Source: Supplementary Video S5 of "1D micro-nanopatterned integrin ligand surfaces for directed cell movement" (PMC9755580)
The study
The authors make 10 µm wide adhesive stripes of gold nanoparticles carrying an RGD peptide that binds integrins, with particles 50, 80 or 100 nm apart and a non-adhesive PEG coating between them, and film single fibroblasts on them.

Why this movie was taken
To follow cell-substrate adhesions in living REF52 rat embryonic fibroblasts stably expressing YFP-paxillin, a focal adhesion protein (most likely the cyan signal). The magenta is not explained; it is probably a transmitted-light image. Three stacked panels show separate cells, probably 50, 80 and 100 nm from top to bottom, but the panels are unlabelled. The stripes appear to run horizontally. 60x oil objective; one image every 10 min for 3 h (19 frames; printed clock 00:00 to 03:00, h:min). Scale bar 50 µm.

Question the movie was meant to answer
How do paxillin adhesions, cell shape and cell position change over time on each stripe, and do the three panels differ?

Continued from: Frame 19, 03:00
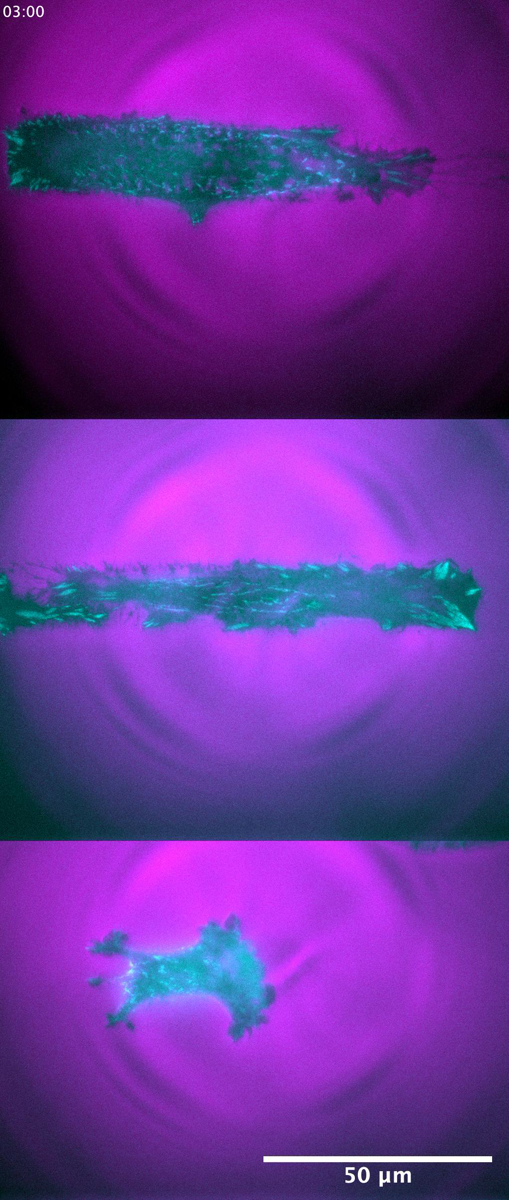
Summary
These fibroblasts move by coupling actin-driven protrusion to integrin adhesions, which contraction loads until some fail. The top cell repeatedly stretches and releases while keeping one direction. Its tail let go at 00:20-00:30, by 01:10 and between 02:00 and 02:30, and after each release its rear spread back over the vacated path (00:50, 01:20, 03:00). Its front kept advancing, fastest during the first release. The middle cell kept large paxillin streaks at both ends and lost its tail in jumps (00:10, 01:10). After meeting a neighbour it extended its former rear as a second front (02:00-02:30), while its original front weakened, collapsed and re-spread by 03:00. The bottom cell, whose fans carried mainly fine paxillin dots, was held between two opposing fans from 00:30 until one failed by 01:40. It stayed compact at 01:50, then built a broad new front by 03:00. Actomyosin tension and integrin clustering probably explain these differences, but neither was labelled.

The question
Largely, for these three cells. Paxillin and shape are readable: short flank and front streaks with repeated tail release in the top cell (00:00, 01:20, 03:00); larger streaks concentrated at the ends in the middle cell (00:30, 01:50, 03:00); and small dots with two fans, collapse and late polarisation in the bottom cell (00:30, 01:20, 01:50, 03:00). This fits weaker adhesion maturation at wider spacing, though adhesion size did not fall steadily from top to bottom. Position can be followed despite stage recentring, because adhesions and cell remnants stay fixed on the stripe. The top cell's front travelled about 50 µm in one direction in 3 h, roughly 17 µm per hour. The middle cell's front advanced about 40 µm by 02:00, before its former rear re-extended about 30 µm the other way. The bottom cell made little progress until its collapse; its new front then gained about 14 µm between 02:00 and 03:00. Defocus hides bottom-cell adhesions at 00:10-00:20. With unlabelled panels, one main cell each and a neighbour in the middle panel, spacing cannot be established as the cause.

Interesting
First, the middle cell's rear became protrusive after neighbour contact, with large new streaks. This could be contact-triggered repolarisation, but it began some 40-50 minutes after contact at 01:10, whereas neural crest cells on lines switch immediately [PMC3773336], and the original front re-spread. I am moderately unsure. Filming isolated and colliding cells with a Rac activity sensor and a membrane marker would test it.

Second, the bottom cell polarised without visible long streaks at its new front, which arose from the end that held during collapse; its brightest paxillin gathered in the body and at the rear. Dot-like adhesions may support protrusion but coordinate opposing fronts poorly. The sequence is clear, the cause uncertain. TIRF imaging with traction measurements and mild myosin inhibition, across many cells and spacings, would test it.

Third, by the scale bar, the top cell is about 17 µm wide, the middle about 15 µm, and the bottom cell's fans reach about 27 µm, beyond the stated 10 µm stripe. The cells may overhang or grip adsorbed matrix protein, or the pattern or scale may differ from nominal. I am confident of the mismatch, not its reason. Imaging stripe edges, fibronectin and paxillin together, and checking calibration, would separate these.

